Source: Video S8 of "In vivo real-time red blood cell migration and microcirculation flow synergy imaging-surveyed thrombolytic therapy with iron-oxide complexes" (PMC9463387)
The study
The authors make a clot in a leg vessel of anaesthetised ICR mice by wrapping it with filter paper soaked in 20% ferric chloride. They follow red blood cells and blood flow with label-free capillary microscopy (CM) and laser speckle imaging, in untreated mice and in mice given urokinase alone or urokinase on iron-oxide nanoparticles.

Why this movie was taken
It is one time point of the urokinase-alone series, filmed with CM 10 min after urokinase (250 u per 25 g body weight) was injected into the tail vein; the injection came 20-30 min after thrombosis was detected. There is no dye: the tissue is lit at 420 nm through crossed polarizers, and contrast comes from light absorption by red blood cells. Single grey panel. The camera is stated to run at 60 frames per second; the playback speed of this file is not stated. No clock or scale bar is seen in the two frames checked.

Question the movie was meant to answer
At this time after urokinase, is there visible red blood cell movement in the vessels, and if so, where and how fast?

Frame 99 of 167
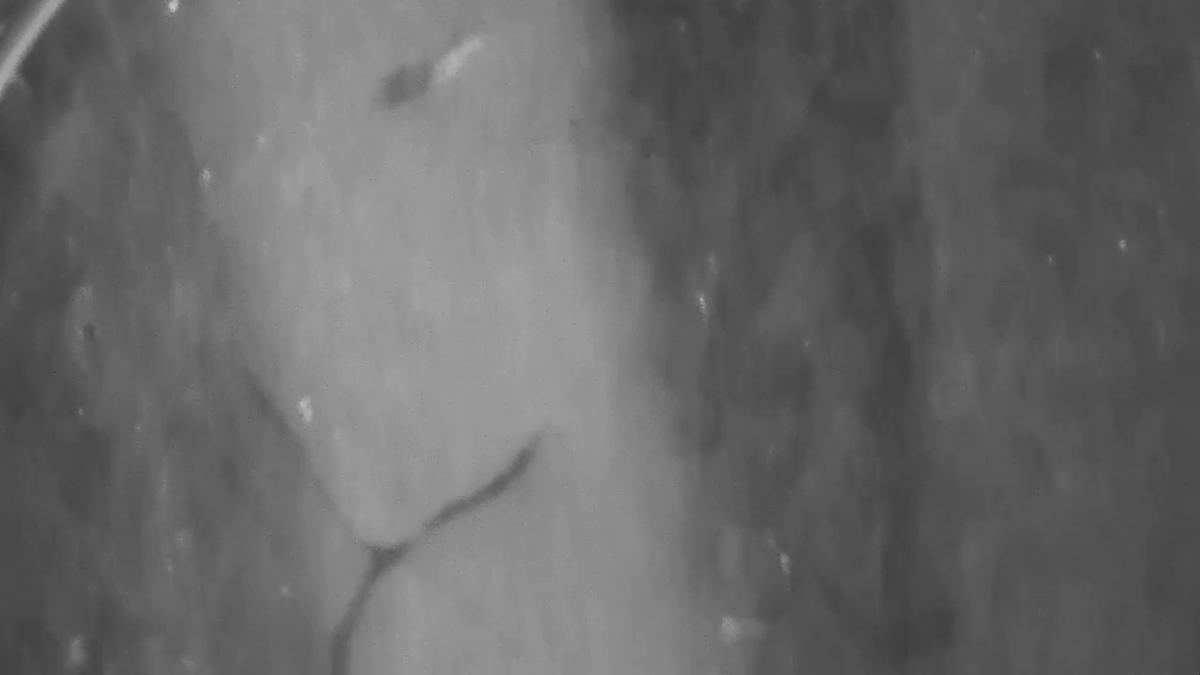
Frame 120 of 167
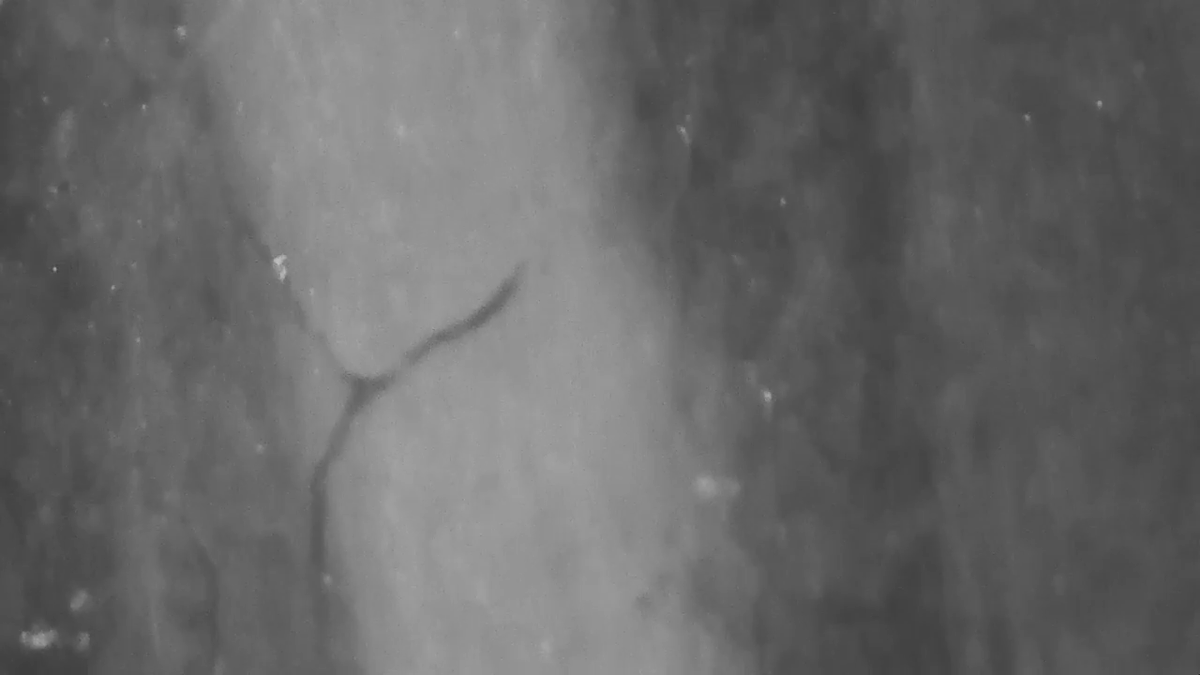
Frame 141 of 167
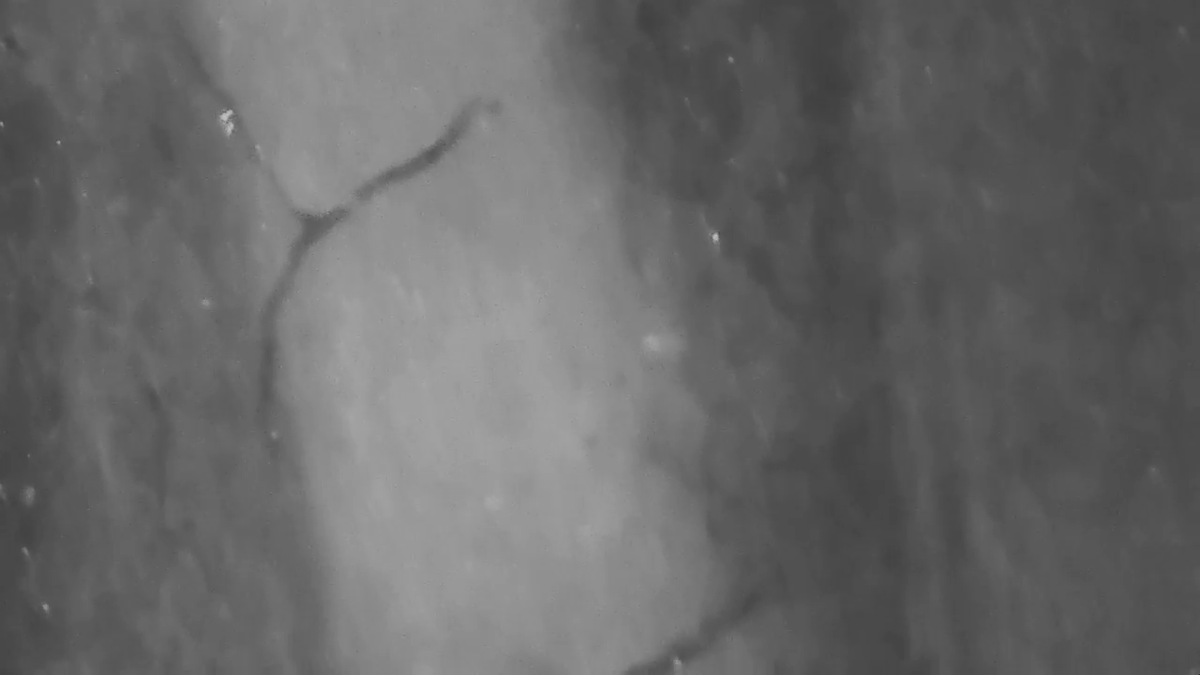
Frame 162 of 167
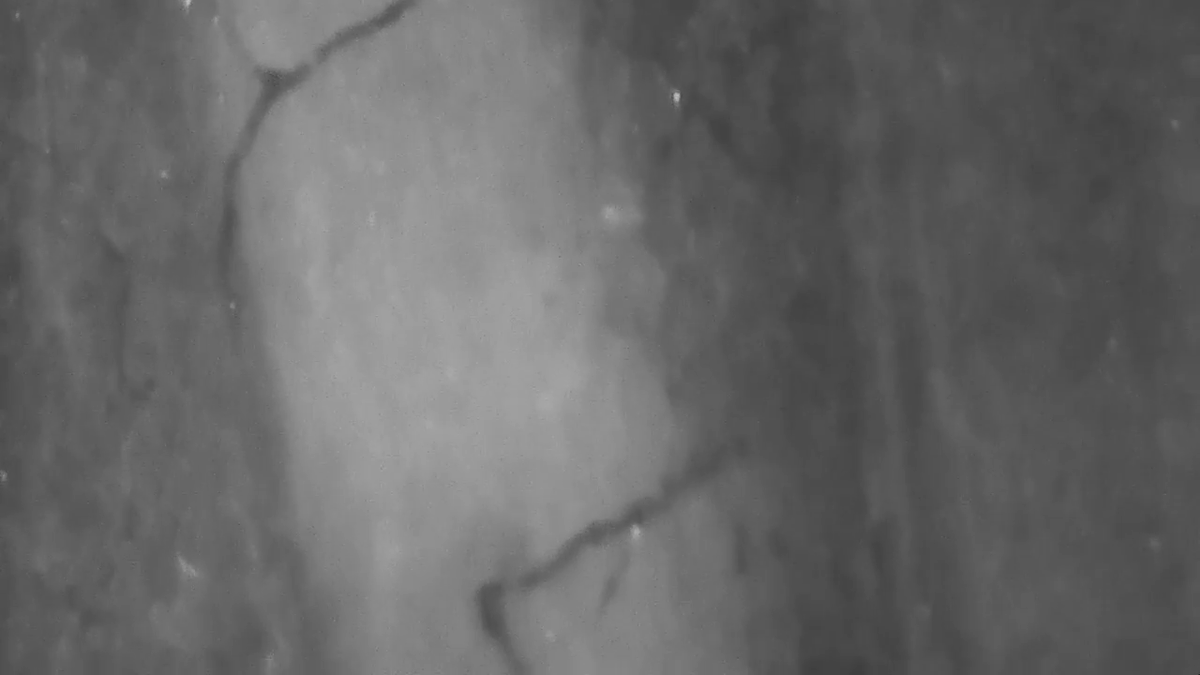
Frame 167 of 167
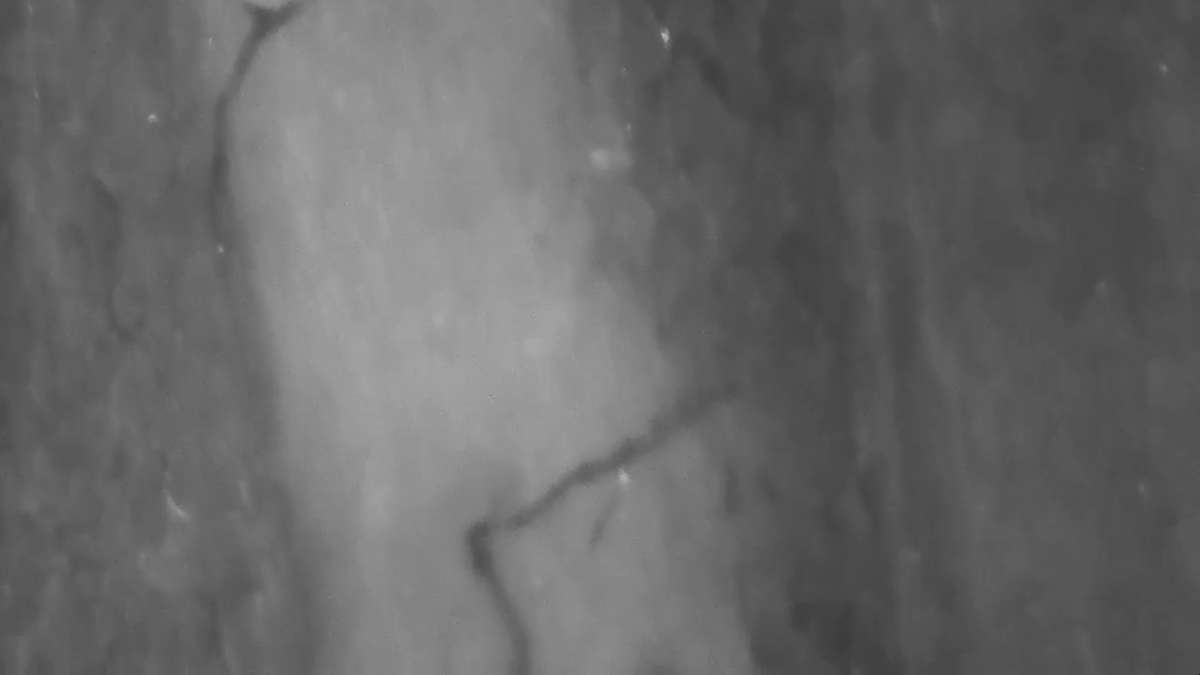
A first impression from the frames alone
Both branches are poor in red cells where they meet the junction, while the junction and trunk stay dark. The notes describe the fixed pale notch on the oblique branch only. In the sharper frames the border branch is also thin and faint between the bright speck and the junction, and looks broader and darker again beyond the speck. The junction itself is a dark, roughly triangular node. Two narrow or cell-poor segments flanking one node would be unexpected for random gaps in stalled blood. If the trunk feeds the branches, sphincter-like mural-cell constriction at the branch origins is possible; retained cells at the node with plasma-filled necks is another option. The border branch may look thin only because it runs along the edge of paler tissue, or because a pale surface speck lies over it. No flow direction is seen.

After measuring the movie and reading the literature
Dark capillary junction with two different pale branches
Ten minutes after a clot-dissolving drug was given to a mouse with a leg clot, a small vessel fork looks densely filled with red cells while one branch has a single short gap near it and the other is faint along most of its measurable length; one fork in the paper's before-clot movie looks partly similar, and whether the pale parts hold only plasma or are narrowed cannot be told.

What cannot be settled comes first. The movie shows light absorbed by red cells, not vessel walls, so a pale stretch may be plasma, a narrow lumen or a dip in depth. A plasma dye, mural-cell label and depth stack are needed and do not exist here. There is one fork, in one animal.

The field drifts past a Y-shaped vessel in a mouse leg 10 min after urokinase. I aligned 42 frames and fitted absorbance across each limb. The node is the darkest part. Both branches (2 of 2) are pale beside it, but only 1 of 2 has a local neck. The oblique branch has a fixed gap, 18 px long, about 40 px out (OD 0.08 against 0.25-0.41 beyond). The border branch is thin and faint from 30 to about 115 px, and its reported darkening beyond the speck does not survive masking. The trunk also pales. Injected columns and a simulated uniform Y show that the tissue edge and the fit do not create these pale stretches.

A dark elbow later in the movie has a similar nearby gap, and there the vessel does look narrower. In the pre-clot movie S7, one fork has a dark node and a pale left neck (54 of 56 frames), while its right limb is irregular. That node lies among fat cells, so tissue shadow may add to its darkness. Two other forks could not be used, because acute angles make false pale necks in this measurement. In S9 one vessel has fixed gaps with no junction shown.

I favour uneven cell packing in a nearly stopped fork, with a second branch that is simply thin, at about 55%. The gap's unchanged width does not argue against constriction, as I first wrote: with enough blur a narrowed tube would look the same. The persistence of the S7 neck, the elbow's narrowing and the position of both S8 gaps count against my reading, so I give a narrowed origin about 25%. One neck before the clot makes a constriction caused by clot or drug less likely, though not impossible.

Narrow branch origins are described in brain, pericyte-associated blocks in heart, and lingering cells at forks in flowing muscle. The paper's Fig. 4 shows another part of this movie, and no fork or gap is mentioned in the text read. What is left as new is a single example in this setting, with the cause untested.

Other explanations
1) Narrowed lumen at branch origins (mural-cell constriction or fixed shape), about 25%. My earlier argument that unchanged width excludes it fails: in simulation an 18 px constriction to radius 1.5 px gives OD ratio 0.21 and width 13.7 against 14.2 px when blur is 5.5 px, matching the oblique gap (ratio about 0.25), whereas at 3 px blur it would give 7.6-7.9 px. The true blur is unknown. For: position, persistence, narrower elbow gap, S7 left neck, brain precedent. Against: no recovery on the border branch. Active constriction caused by clot or drug is less likely than fixed shape because one S7 neck is pre-clot.
2) Vessel dipping in depth or covered by pale tissue, about 15%. For: the oblique limb and trunk fade at their far ends and a bright speck lies by the border branch. Against: no broadening at the oblique gap. Not tested, no depth stack. Lens dirt is excluded because the gap moves with the tissue.
3) Tissue-edge or fitting artefact as the whole cause, about 5%: against it checks. It does explain the apparent darkening beyond the speck.
4) Equal tubes meeting in projection: node/limb only 1.02-1.16, against roughly two-fold for node/trunk. A bulb-like node or denser packing is still needed; which is untested.

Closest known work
Nearest opened: PMC6971292, precapillary sphincters in mouse cortex. Same: a narrow stretch where a capillary leaves a branch point (sphincter 3.4 um), often followed by a bulb. Differs: the bulb lies after the sphincter on the branch, not at the fork; plasma dye and mural label measured a lumen there, whereas only red-cell absorbance is seen here.
PMC5705208 (opened): capillary blocks near pericytes, some pericytes at branch points, after coronary occlusion. Differs: heart, reperfused, pericytes labelled.
PMC13351919 (opened): red cells linger at fork apices in hamster skin muscle; its introduction cites intermittent voids downstream. Differs: flowing, transient.
PMC11480766 and PMC7571285: search openings only.
Left as new: one example of a fixed cell gap near a dark fork in a mouse leg after ferric chloride and urokinase. No such report came up in checks, which match titles and abstracts only.

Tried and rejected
Rejected: edge-of-tissue artefact as the whole cause; fit bias in the S8 fork; darkening beyond the speck; a gap travelling along the vessel; equal-tube projection as the whole cause of the dark node. Withdrawn from my first version: unchanged width as evidence against constriction, and both upper limbs of the S7 fork as clean necks. Not usable: the second S7 fork and the S9 side branch. Failed: first registration script, replaced; the step-fit is unstable at the node, so node values come from a check.

